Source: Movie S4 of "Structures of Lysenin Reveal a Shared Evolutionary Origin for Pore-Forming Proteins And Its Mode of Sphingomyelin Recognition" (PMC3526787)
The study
The authors determine crystal structures of lysenin, a pore-forming protein that interacts with the membrane lipid sphingomyelin, and test structure-guided alanine mutants in lipid-binding assays and on live cells.

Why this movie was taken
It belongs to a set of five comparing wild-type lysenin, three single mutants and one double mutant. Here cultured human Jurkat cells at 37°C receive, most likely, the Lys21Ala mutant, added about 1 min into the recording. Single panel, confocal: red is CellMask PM Orange, a plasma membrane label; green is SYTOX Green, a nucleic acid dye that cannot cross an intact membrane; grey is transmitted light (DIC). Overlapping red and green appears yellow. 63x objective. Acquisition was one scan every 13 s, with time-lapses described as lasting 65 min; this file has 30 frames, so the interval between them is uncertain. No clock or scale bar is visible in the frames supplied.

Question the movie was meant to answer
Does this lysenin variant affect the integrity of the cells' plasma membrane, and if so, how quickly and in how many cells?

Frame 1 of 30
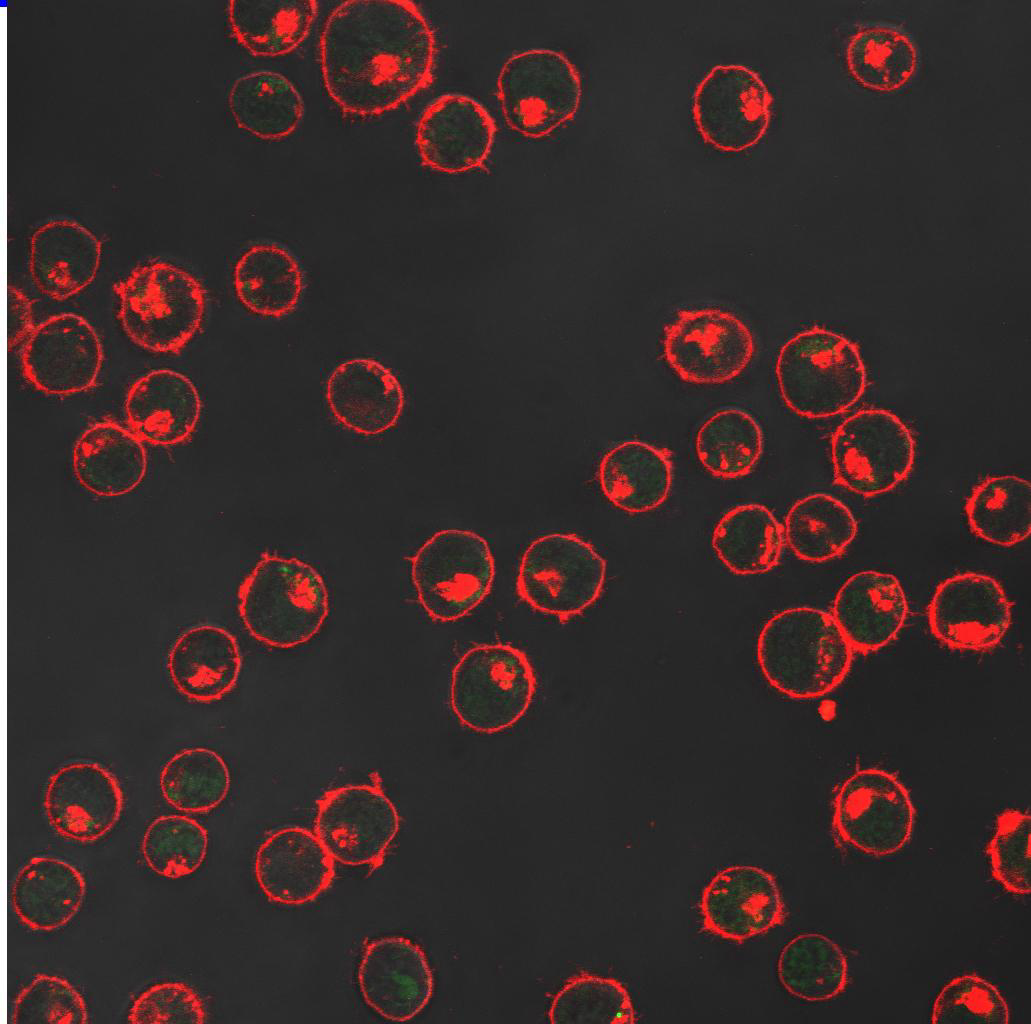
These are Jurkat cells, a human T-cell leukaemia line that grows in suspension, so they sit as separate spheres. Each cell depends on its plasma membrane to hold ion gradients and exclude large or charged solutes. Sphingomyelin, enriched in the outer leaflet of such membranes, is lysenin's receptor. In other work, bound wild-type lysenin assembles into nine-subunit rings that insert a β-barrel pore 1.6–2.5 nm wide [PMC4865846]. The experiment asks whether the variant, probably Lys21Ala, still achieves this on living cells. SYTOX Green serves as the breach sensor: once it can cross the membrane, it binds nucleic acids and brightens strongly, mainly in the nucleus.

At this stage, probably before the toxin is added, all of the roughly forty-six cells in view are holding their barrier. CellMask traces a continuous surface around each one, and many carry fine projections, probably microvilli or short filopodia. Most also contain a bright cluster on one side, probably endocytosed membrane label gathered in juxtanuclear endosomes, as expected of cells with active membrane traffic. SYTOX gives only a faint interior haze, slightly stronger in a few cells, plus rare small puncta; no nucleus is brightly stained. The haze may be autofluorescence or slight dye uptake, and sets the baseline for detecting permeabilisation.

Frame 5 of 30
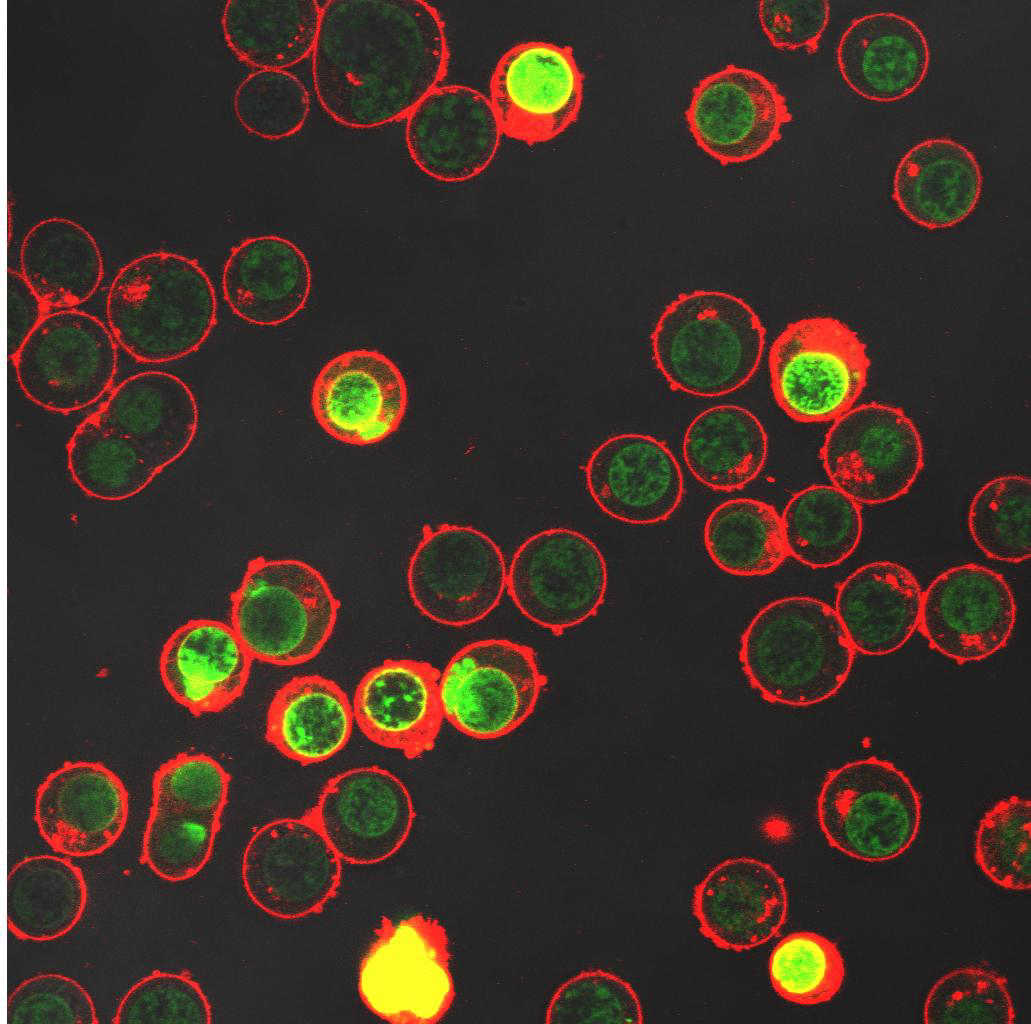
The toxin variant is breaching the plasma membrane, so if this is Lys21Ala, it still forms damaging lesions. From frame 3 the cells swell and round up, and those that can be traced are about a quarter wider by frame 5, although a small focus shift may contribute. Their fine projections give way to short knobs and their juxtanuclear CellMask clusters shrink. Ions and water are probably entering through pores faster than the cells can compensate. SYTOX then faintly outlines most nuclei, suggesting slow dye entry through limited lesions.

Two touching pairs lose the membrane between them by frame 4, while all four nuclei are still dim; at frame 3 each cell had its own complete outline. They have probably merged before gross barrier loss, either by fusion or because recently divided sisters reopened a remaining bridge.

About ten of roughly forty-eight cells have since lost the barrier much more completely, three of them by frame 4. In these, SYTOX fills the nucleus and CellMask floods the cytoplasm, presumably reaching internal membranes. In at least four, nuclei that were simple discs at frame 4 now have a bright SYTOX-positive mass pushed out at one side, probably chromatin herniating through a ruptured nuclear envelope. The timing differs even between neighbours, perhaps through differences in bound toxin or repair.

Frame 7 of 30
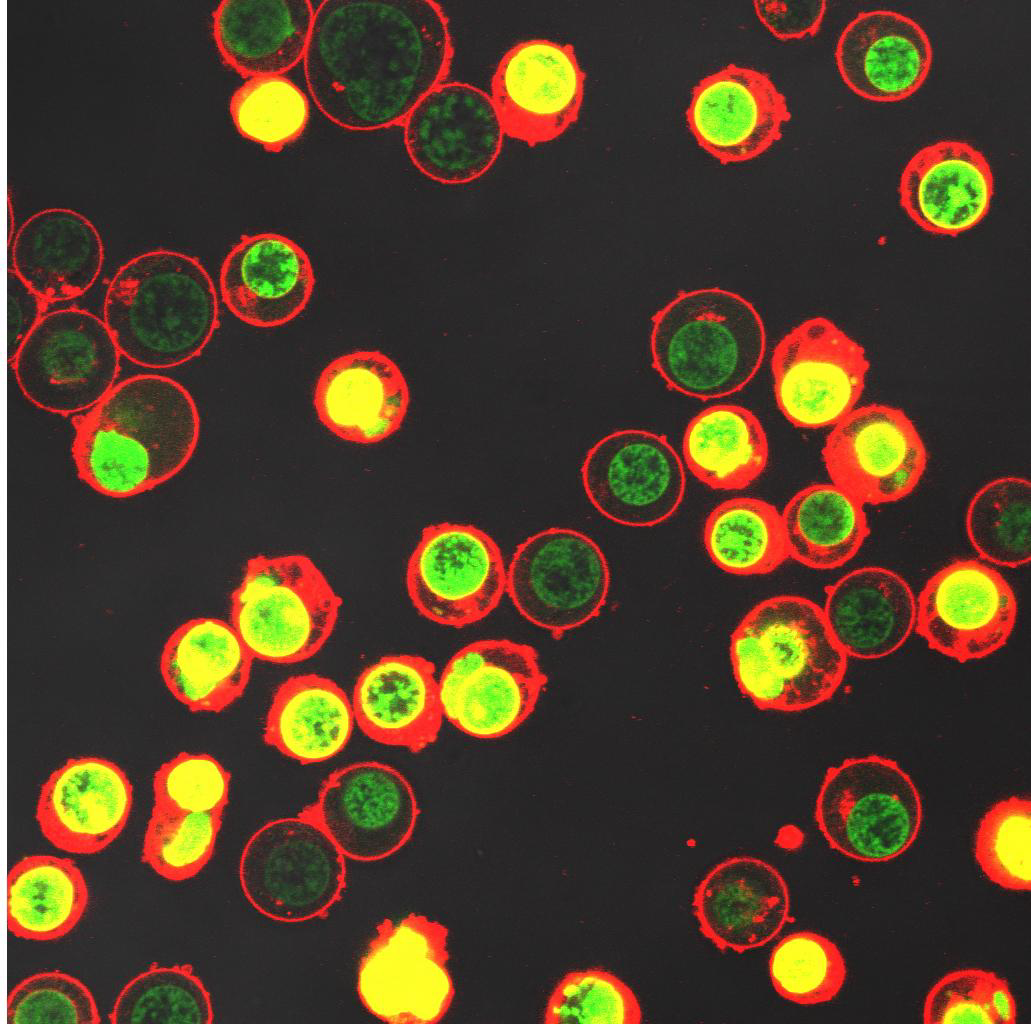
The plasma membrane barrier is now failing across the population: cells with brightly SYTOX-filled nuclei rise from about ten to nearly thirty of forty-eight, most of them by frame 6. The previously dim small cell beside the large one near the top crosses within one frame, whereas others still hold at a faint nuclear signal that rises slowly. This supports gradual leakage followed by sudden barrier loss at a cell-specific threshold.

Breached cells keep a CellMask outline, so they become leaky rather than disintegrating. CellMask rises in their cytoplasm, probably by staining internal membranes, although its apparent nuclear signal may be SYTOX bleed-through.

Nuclear rupture recurs. In one large cell in the right-hand cluster, the nucleus shrinks as a bright SYTOX-positive mass appears beside it, and a smaller bud appears on another nucleus in the same cluster by frame 6. Both nuclei were single before the breach, so escaping chromatin is more likely than a second nucleus.

The left-hand merged pair loses its waist by frame 6 and rounds into one body, as expected if the two cells share a single membrane and cytoplasm. One nucleus slips out of the focal plane, leaving a hazy patch, and the other fills with SYTOX only at frame 7, so merging came before barrier loss.

About twenty cells still resist.

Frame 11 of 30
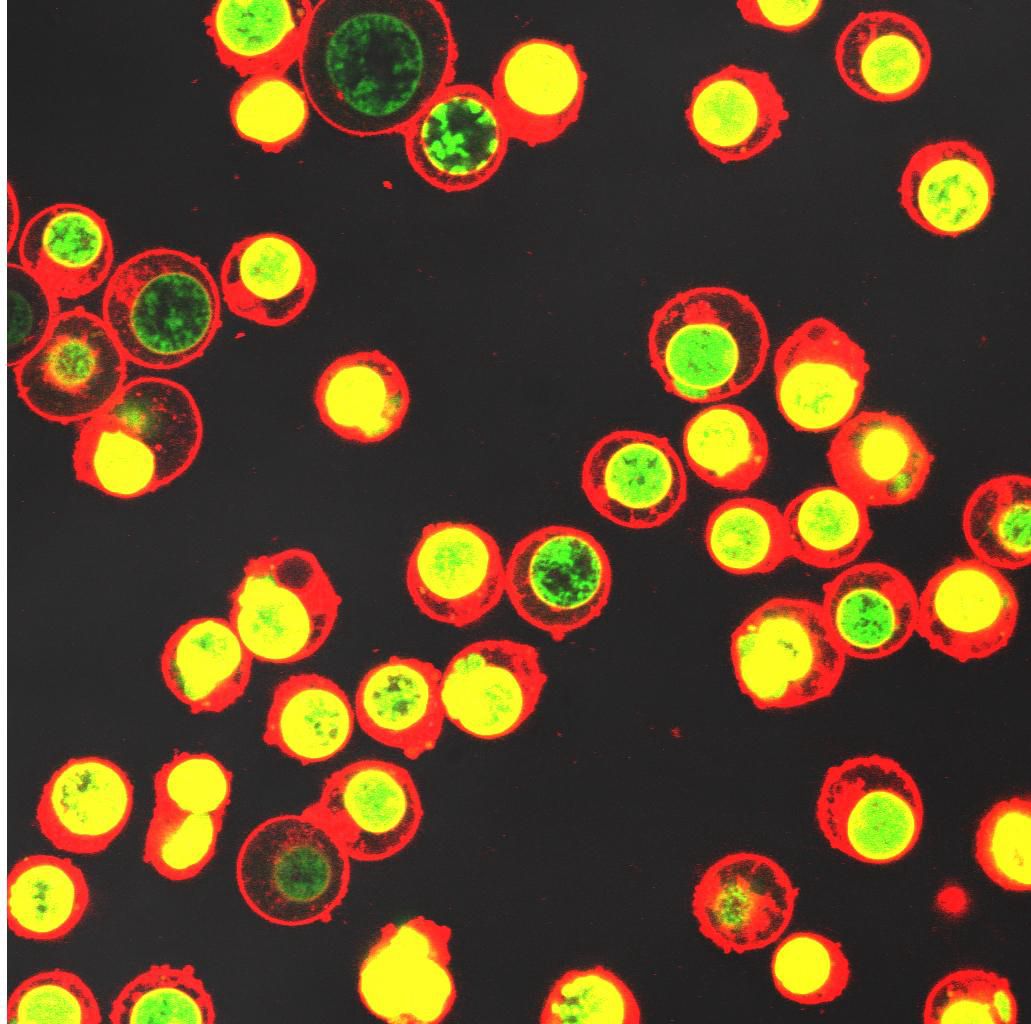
The toxin variant has now opened nearly every cell: only about six of roughly forty-eight still lack a strongly SYTOX-stained nucleus, down from about twenty. Breaches continue one by one rather than in a wave. The dim cell touching the large one in the right-hand cluster holds until frame 9, brightens sharply at frame 10 and fills further by frame 11, as CellMask rises in its cytoplasm and around its nucleus. Its internal membranes are probably becoming accessible to the dye.

In a few cells, including this one, the nucleus contracts while SYTOX is still faint, so the nucleus responds before the main dye entry, probably to altered ions or water in the leaking cell. Once strongly stained, most nuclei hold their width or widen slightly as they fill. The large top cell's indented nucleus rounds into a sphere by frame 9, also before strong staining. In the cell beside it, chromatin clumps that were faintly visible earlier stand out sharply between dark gaps as more dye binds.

The remaining cells leak slowly, and two show a modest nuclear rise with increasing internal CellMask. Survival therefore looks like delay, perhaps through less bound toxin or better repair; in monocytic cells, lysenin triggers calcium influx that activates membrane repair [PMC7914786]. Most breached cells keep their outlines, still favouring permeabilisation over disintegration.

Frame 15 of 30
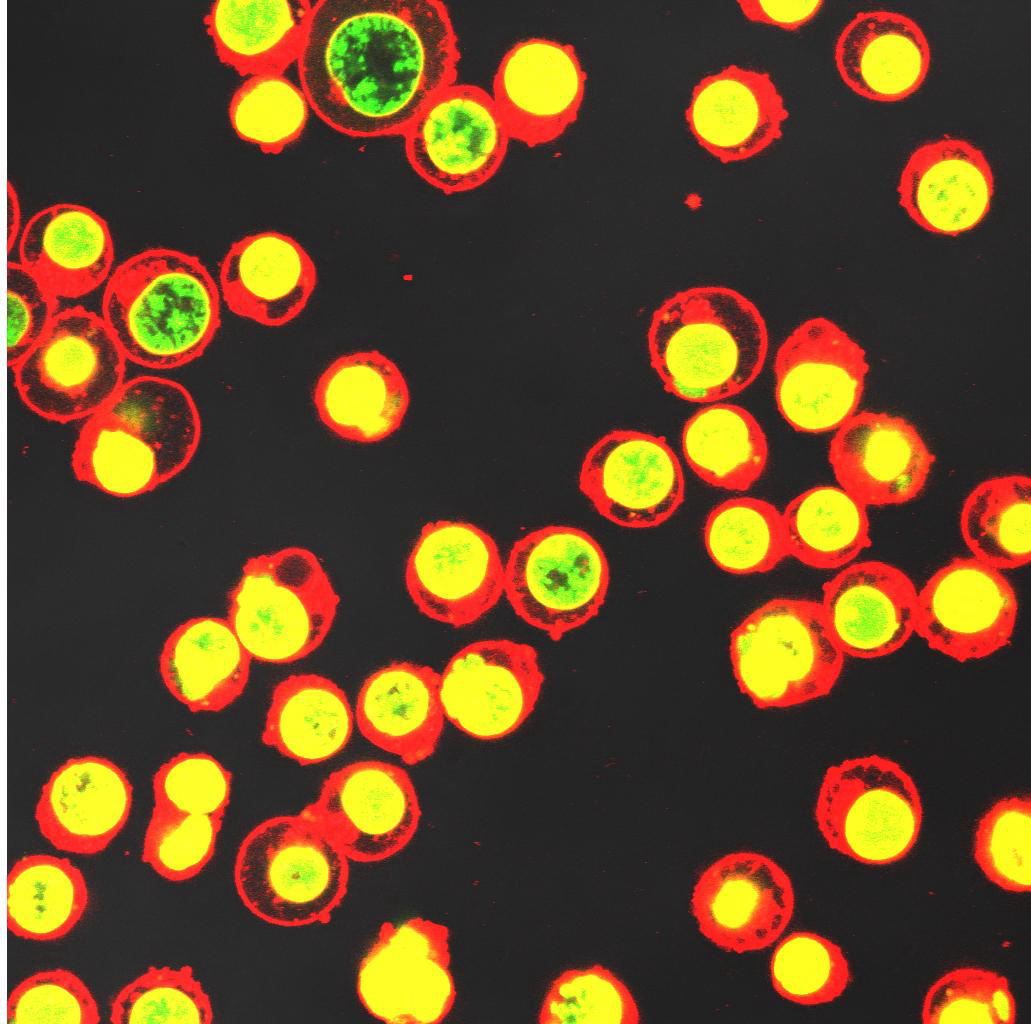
The toxin variant has now opened every cell whose nucleus is in view: the six holdouts all become strongly SYTOX-positive, confirming that their survival was delay rather than resistance. They fail at separate times. Most brighten clearly over frames 12 and 13, whereas the cell cut off at the left edge lags and becomes bright only from frame 14.

These late cells, notably the large ones at the top and in the left cluster, brighten over several frames rather than in one step. The sharp threshold inferred earlier therefore does not fit every cell; fewer or smaller lesions, or a larger nucleus to fill, could slow dye loading.

CellMask rises around their nuclei, probably on newly reached internal membranes including the nuclear envelope. In the two large nuclei, rising SYTOX brings out chromatin clumps that were already faintly visible, and neither nucleus shrinks much, so the clumped pattern is not a product of nuclear collapse. In earlier-breached clumped nuclei, dark gaps partly fill, perhaps through continued dye binding or chromatin loosening. Cell outlines barely change, so the swelling phase appears over and the permeabilised cells remain intact as bodies.

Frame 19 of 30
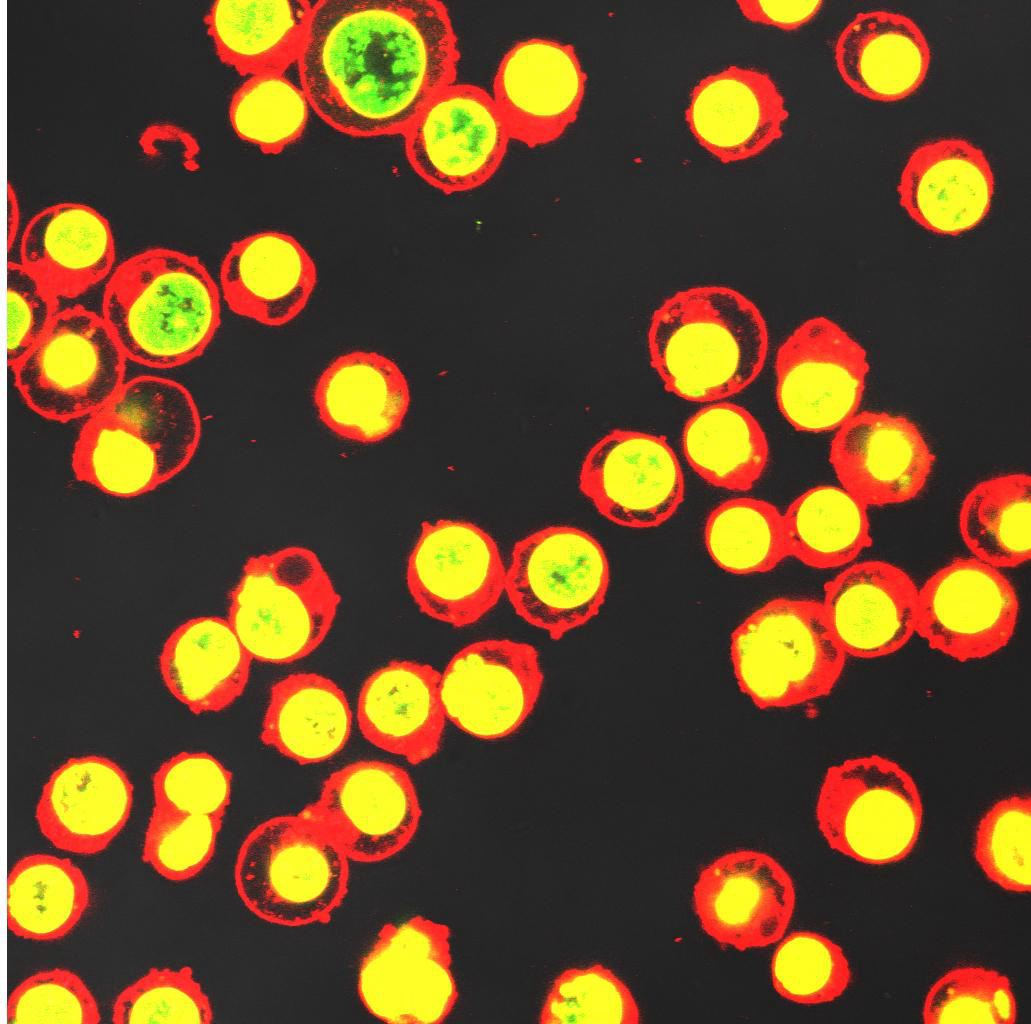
With no intact nucleated cell left in view, the toxin's effect has moved from breaching membranes to equilibration inside already open cells. SYTOX keeps filling the last-breached nuclei: in the large cells at the top and in the left cluster, dark gaps between chromatin clumps narrow gradually over several frames. The top nucleus also seems to widen slightly, so chromatin may be loosening as well as binding more dye. Most earlier nuclei are already near saturation and can report little further change.

CellMask spreads through more of the large left-cluster cell's cytoplasm, consistent with continued staining of internal membranes. Nuclear CellMask-channel signal rises alongside SYTOX, as in one right-cluster cell, where bleed-through remains a likely explanation.

The presumed escaped chromatin in the large right-cluster cell stays beside its nucleus rather than dispersing. Cell outlines and the joined pairs barely change, so plasma membranes fail as barriers while still holding the cell bodies together.

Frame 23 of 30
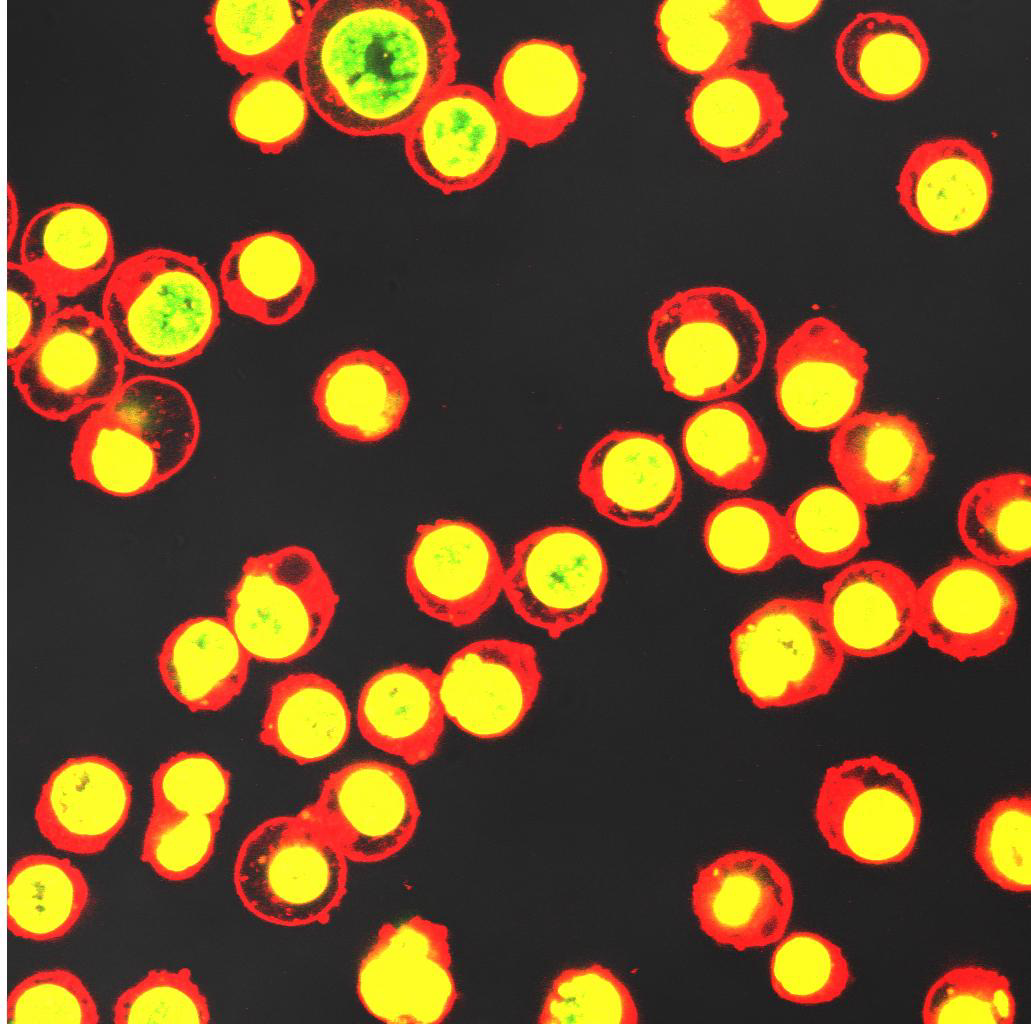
The opened cells are now close to a dead-end equilibrium: SYTOX loading continues only in nuclei that are not yet saturated. In the large left-cluster cell, the gaps between chromatin clumps keep narrowing, and overlap with CellMask-channel signal spreads inward. The large top nucleus follows more slowly and keeps a dark centre, perhaps a nucleolus or chromatin-poor space. Slow dye binding, chromatin loosening and bleed-through could each contribute, and their shares cannot be separated here.

Cell outlines, joined pairs and the presumed escaped chromatin hold steady, with no renewed swelling. Resealing cannot be judged, because SYTOX already bound to DNA would keep nuclei bright even if some lesions closed. A curved CellMask-positive membrane fragment without SYTOX, drifting through since frame 18, leaves view after frame 20. It was probably shed from a cell, but its source is unseen.

A SYTOX-filled cell body with a lobed or paired nucleus appears at the top edge in frame 23, next to a breached cell. It arrived already permeabilised, so it is not a new breach.

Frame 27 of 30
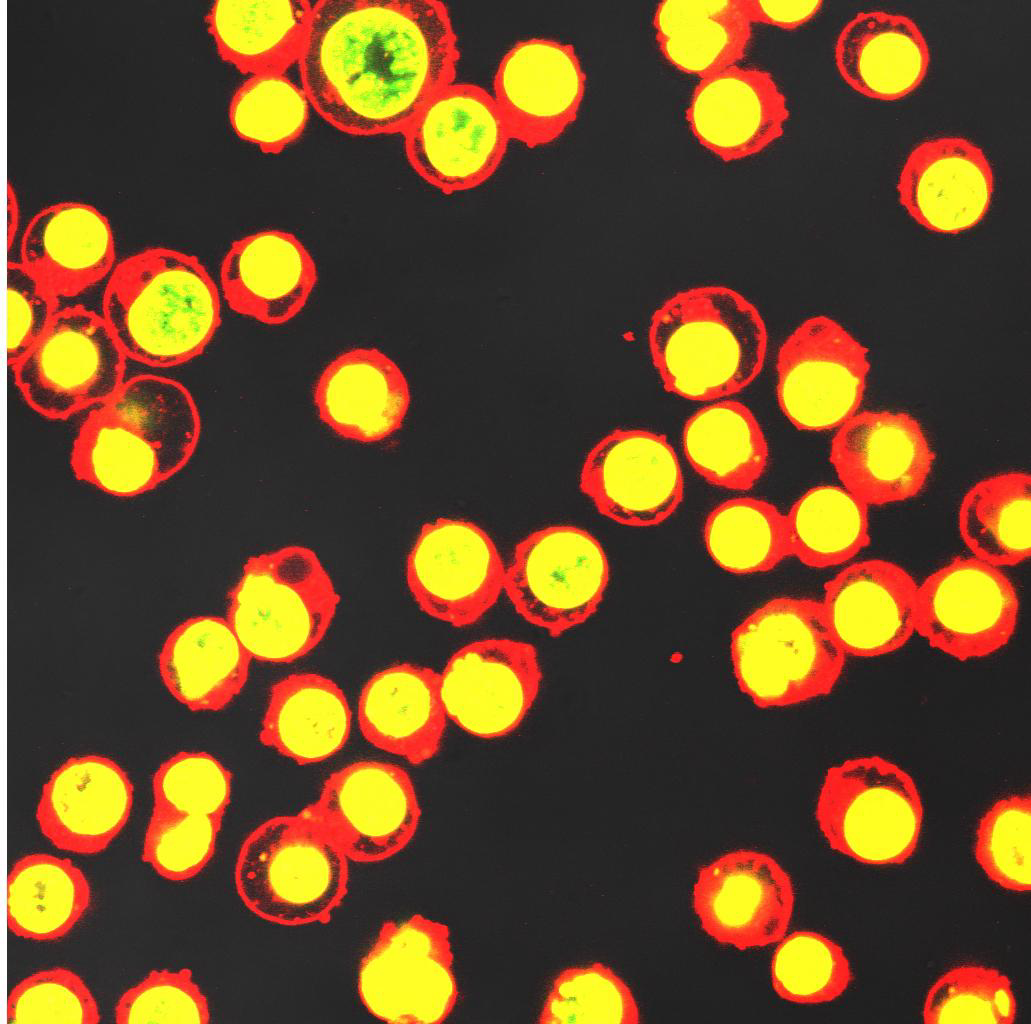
The breached population is now almost static: the remaining change is slow dye equilibration inside dead or dying cells. Small SYTOX-dominated patches and gaps shrink slightly in several nuclei, including the large left-cluster cell and the central cell beside the right cluster. The large top nucleus changes least and keeps its dark centre. Remaining binding sites are probably filling slowly, with bleed-through still possible where the CellMask-channel overlap spreads.

Cell outlines, knobs and joined pairs hold their shape, so the lesions leave the cell bodies standing without progressive lysis. The lobed cell body that arrived at the top edge stays beside its breached neighbour, probably adhering to it. Small CellMask-positive, SYTOX-negative particles appear briefly in the medium; they are probably membrane fragments lacking DNA, but no cell is seen releasing them.

